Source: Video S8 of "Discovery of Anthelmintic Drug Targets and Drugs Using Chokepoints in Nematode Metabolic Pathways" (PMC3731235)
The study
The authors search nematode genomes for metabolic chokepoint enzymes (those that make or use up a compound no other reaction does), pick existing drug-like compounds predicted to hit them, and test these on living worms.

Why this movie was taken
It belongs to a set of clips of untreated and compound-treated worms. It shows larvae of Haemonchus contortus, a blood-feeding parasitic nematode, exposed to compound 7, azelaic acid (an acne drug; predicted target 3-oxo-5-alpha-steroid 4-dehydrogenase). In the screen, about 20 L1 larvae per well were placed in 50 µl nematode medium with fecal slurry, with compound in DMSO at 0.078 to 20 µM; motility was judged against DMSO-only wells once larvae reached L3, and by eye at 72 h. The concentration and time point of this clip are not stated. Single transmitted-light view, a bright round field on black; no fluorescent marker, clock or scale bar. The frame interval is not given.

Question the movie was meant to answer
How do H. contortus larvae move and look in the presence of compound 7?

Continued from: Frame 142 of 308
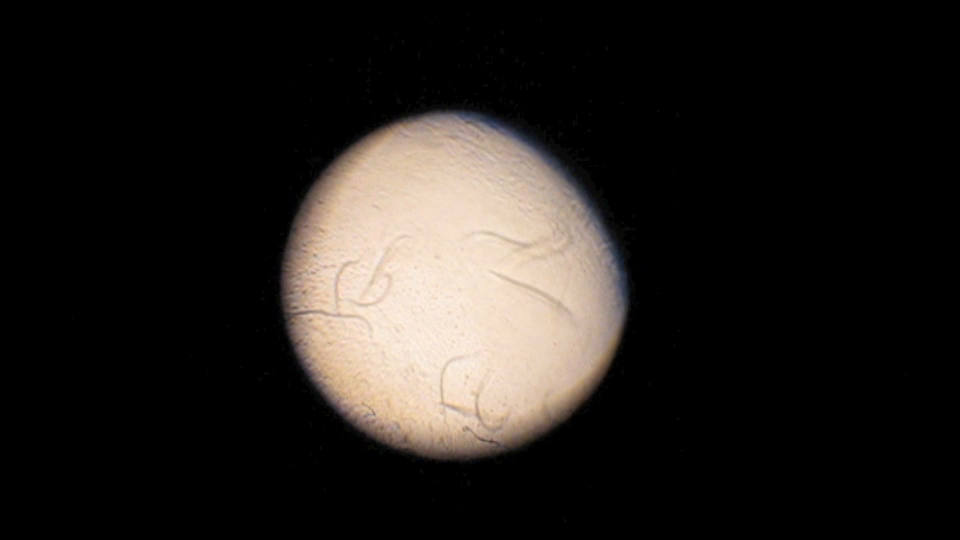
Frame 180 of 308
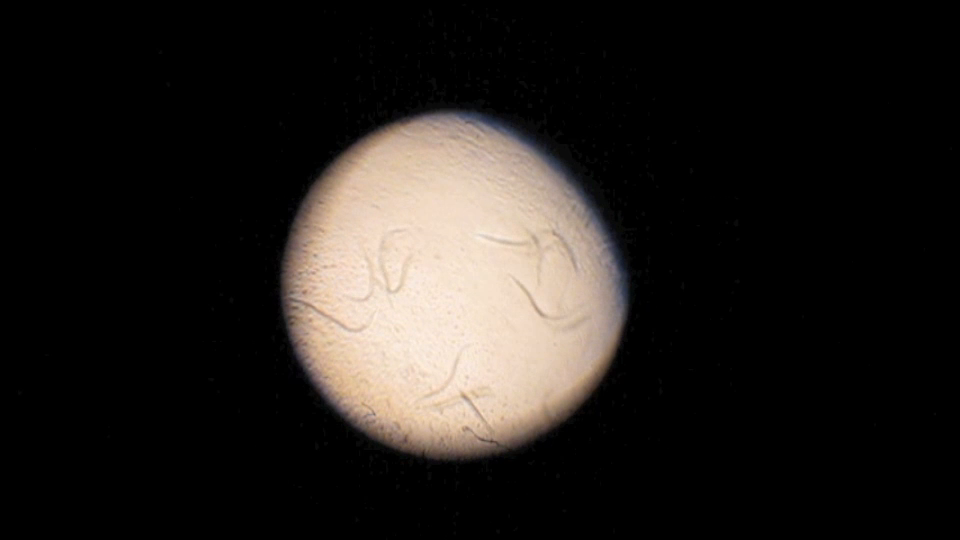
The lower larva of the upper pair regains full-strength strokes, so its weak bending was temporary. From nearly straight it passes through an S, then swings from arch to deep trough and back again, with matching postures about 14 frames apart, close to its earlier rhythm. Between matching postures the whole body sits slightly farther toward the faint larva, while specks in the well do not shift. This small net advance supports my guess that its head leads at that end, although drift in the liquid could contribute.

Near the rim, the inner hook also straightens and curls the opposite way twice, about 20 frames apart. Beside it, two bodies overlap in a near-closed loop, which opens as one arches, flattens and reverses. The edge larva makes only one slow reversal, curling its free tip upward.

The motor circuits can evidently recover stroke strength with azelaic acid present, but they run at different rates. Contact, behavioural state or uneven drug effects could explain the slower larvae.

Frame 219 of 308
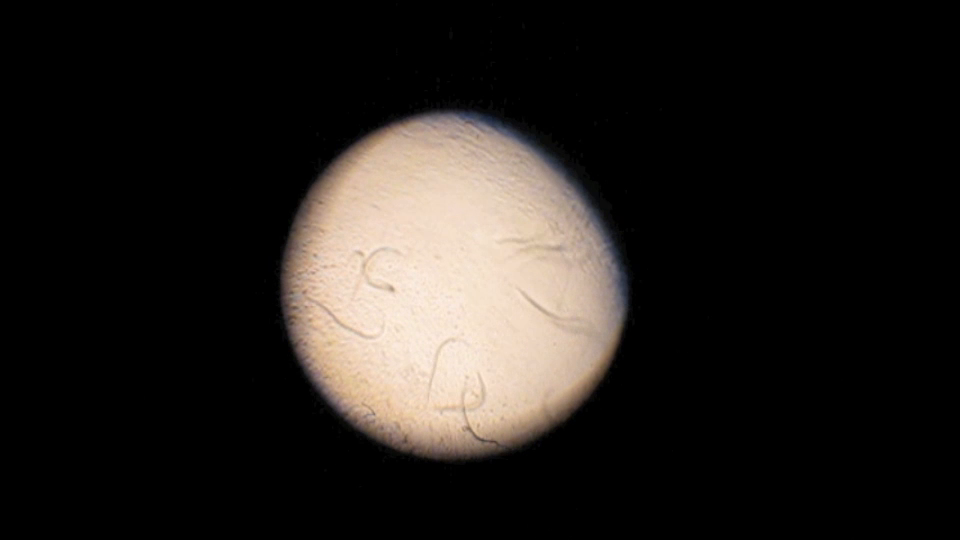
The larvae still alternate contraction between body-wall muscles, at very different rates. The fastest swimmer goes from deep trough to arch and back to trough by about frame 195, some 14 frames, and arches again near frame 202. It then lies nearly straight for about eight frames before a shallow trough at frame 217, so this half-stroke takes about twice as long as usual. Its motor circuit probably slows or pauses in mid-cycle, although a roll turning the bend edge-on could look the same. Its neighbours keep bending throughout, so no shared disturbance is needed. Its doubled outline persists from frame to frame, probably from defocus or reflection near the well wall, so it does not prove an extra larva.

The edge larva takes most of the interval for one cycle, its free tip curling down and then back up. Its rim end finally slides inward, so contact does not hold it permanently. Beside it, the loop opens; one body looks almost straight for about 20 frames, then hooks its tip.

At the near rim, a live larva bends deeply while its far end stays near the field's edge, so part of its stroke may be hidden. Behavioural state or contact remain alternatives to azelaic acid for the unevenness.

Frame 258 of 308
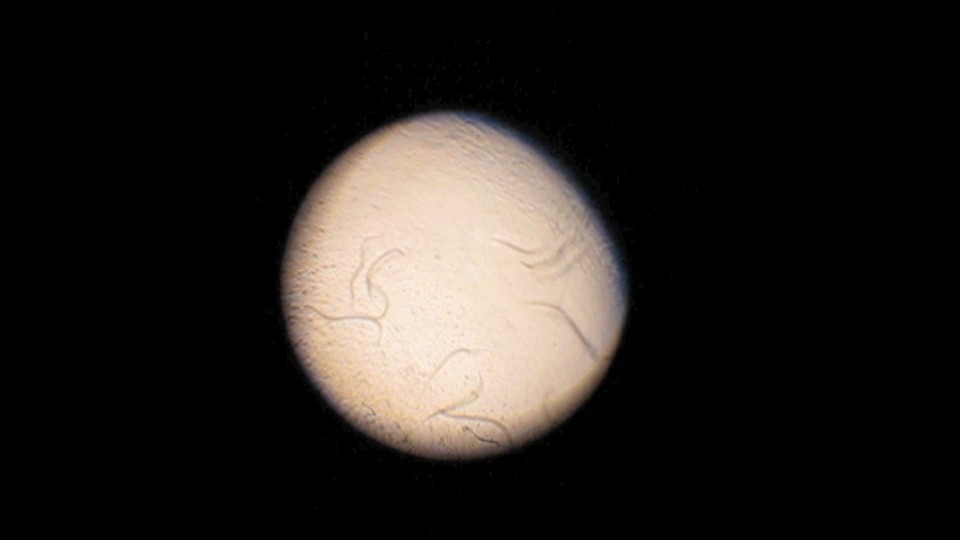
The fastest swimmer is back to full strokes, so its motor circuit had not failed. It alternates between high arch and deep trough with a steady beat: arches recur near frames 224, 239 and 255 and troughs near 231 and 247, about 16 frames apart in each case. Its long straight stroke was therefore a single interruption, not a lasting slowing.

The larva in the middle of the lower group runs the same alternation far more slowly: its arch straightens, reverses, straightens and returns over about 33 frames. The two larvae therefore differ about twofold in rate in the same liquid, which argues for separate motor rhythms. The edge larva deepens its hook into a U, flicks its free tip outward, then points it the other way as the body flattens, so its reversal starts at that tip. The looped bodies beside it uncross and end in S-curves.

The larva at the near rim also unbends and swings its far end around freely, so it is not held there. Slower larvae therefore remain coordinated with azelaic acid; whether it slows them cannot be told from this clip alone.

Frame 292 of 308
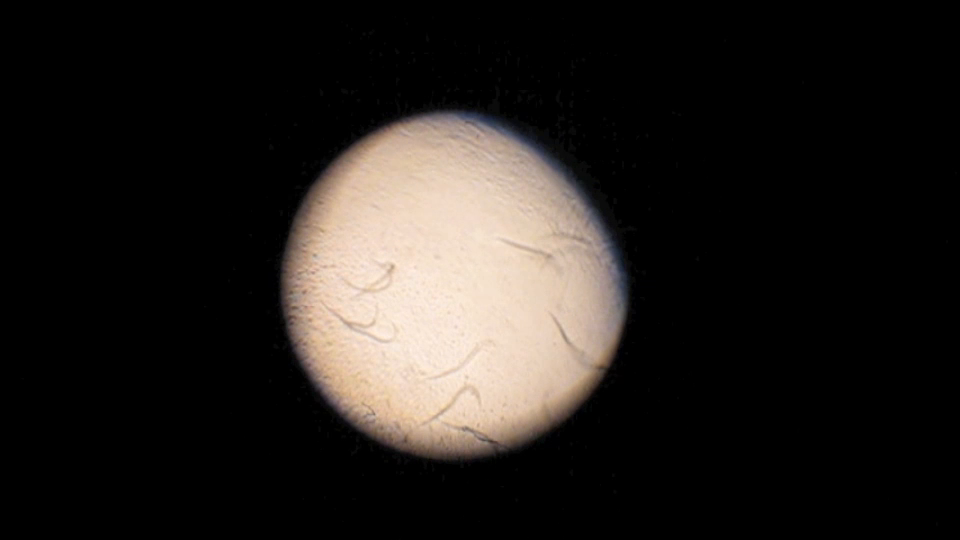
The larvae sustain their swimming rhythm late in the clip, although the fastest swimmer's bends grow shallower. Its troughs fall near frames 263, 278 and 292, about 14 to 15 frames apart, with arches near 271 and 286, so the beat holds while the last arch and trough are weaker. Its leading end now lies beyond the field's edge, which hides part of the stroke. Since frame 76 it has moved most of a body length, toward the end where its waves begin, while specks in the well stay put after the earlier nudge; this strengthens the case that its head leads. Its two neighbours bend the opposite way at most of these moments and repeat on a similar schedule, so close larvae can share a rate without moving in unison.

The lower group's middle larva sags into a trough twice, about 20 frames apart, but only straightens in between instead of arching. Its rhythm is therefore slow and variable, and some strokes are incomplete.

Near the rim, larvae remain slower: nested arches unroll, straighten and become U-bends only by frame 292, while the edge larva curls its free tip up late. Coordination thus persists with azelaic acid, but unevenly, and the cause cannot be assigned from this clip alone.

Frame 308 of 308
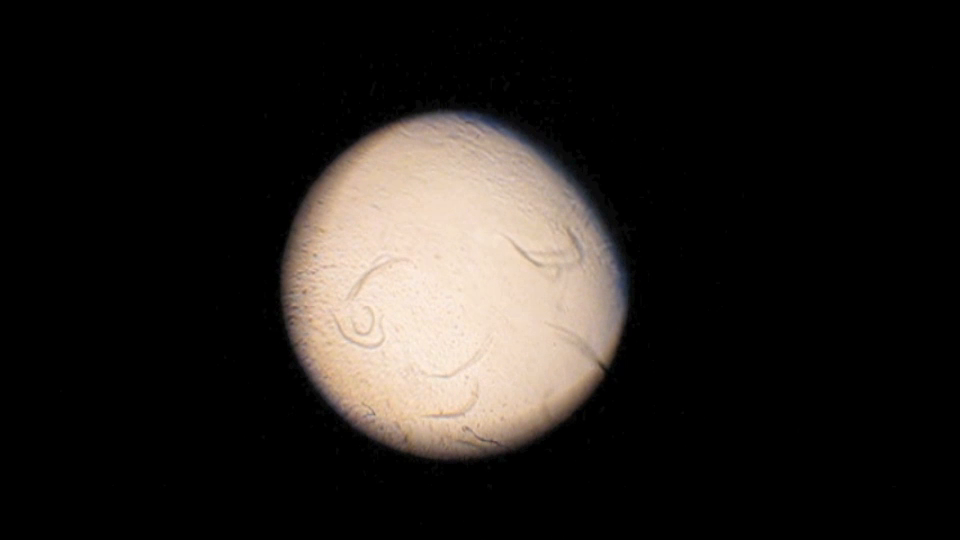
The larvae end the clip still moving, their motor circuits passing bends along most bodies. The fastest swimmer, however, lies nearly straight from about frame 295 and has only begun to bend again by the end, with its leading end out of view. It has recovered from similar straight spells before, so this alone does not show failure. In the lowest complete body of the lower group, a sharp hump near one end slides back and flattens while that end turns the opposite way, leaving a trough by frame 308. This single reversal fills the interval, and its neighbour moves from an S through straight to a trough just as gradually, about 22 frames after its last trough.

The crossed pair nearest the nested larvae swaps trough for arch, while the inner nested larva tightens from a U into a hook, probably through sustained contraction on one flank. At the near rim, another live larva sweeps out of view. Azelaic acid has therefore not abolished coordinated movement here, but slowing, developmental effects and target inhibition cannot be judged without dose, timing and matched controls.

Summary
*Haemonchus* larvae swim by contracting body-wall muscle on one flank while the other relaxes; a pressurised body and elastic cuticle turn each contraction into a bend. Motor neurons probably pass these bends along the body. Active bending was visible by frame 4, travelling bends by frame 10 and full reversals by frame 20. In the upper pair, waves repeatedly began at the same end, probably the head. Their cycle took about 14–16 frames, and the lower of the two, the fastest swimmer, held that beat almost to the end. Three of its cycles stretched to about 21–25 frames, each with a nearly straight spell (around frames 52–66, 134–148 and 206–213), and it was nearly straight again from about frame 295. Full strokes resumed after the first three. Some larvae near the rim and in the lower group were slower, with cycles up to about 33 frames. The fastest swimmer advanced most of a body length between frames 76 and 300; most others travelled little. The whole well was nudged slightly at frame 67. The dark kinked objects near the rim recur in the untreated clip and did not move with that nudge, so they are dirt in the optics, not dead larvae.

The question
The movie answers this partly. It clearly shows larvae with intact outlines making coordinated, alternating bends in compound 7: frames 10–37 show waves and repeated cycles, frame 78 recovery after a straight spell, and frames 180–308 continued swimming. Azelaic acid had therefore not paralysed these larvae at the unstated dose and time filmed. In the study's untreated *H. contortus* clip, three larvae bend with cycles of roughly 18 to 48 frames, so frame for frame the larvae here look no slower. In its compound 1 clip, by contrast, the larvae lie straight and still. This comparison is weak, because few animals are seen and the frame intervals are not stated, so mild slowing cannot be excluded. Resolution is too low to assess stage, gut or fine cuticle damage, and motility cannot show whether the predicted steroid enzyme was inhibited.

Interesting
First, larvae beat at different rates in one field, and individuals changed pace. Untreated larvae also differ about twofold, so no drug effect is needed; stage, behavioural state or contact could explain it. I am confident of the variation, not its cause. Tracking staged, isolated larvae across doses and DMSO, with known frame rates, would separate these.

Second, the fastest swimmer repeatedly lay nearly straight in mid-cycle, once together with its neighbour and later while its neighbours kept bending. This could be a motor pause or a roll turning the bends edge-on; fading ends at frame 68 allow rolling or tilting, and I would not choose firmly. Two-angle or fast focal-stack imaging, ideally with muscle calcium reporters if transgenesis allows, would decide.

Third, that swimmer needed about 15 strokes to advance most of a body length, and it moved toward the end where its waves begin, which supports a head there. Strokes may be inefficient in this liquid. I am fairly sure of the slow travel and moderately sure of the heading. Resolving heads and tracking passive beads would test drift against swimming.

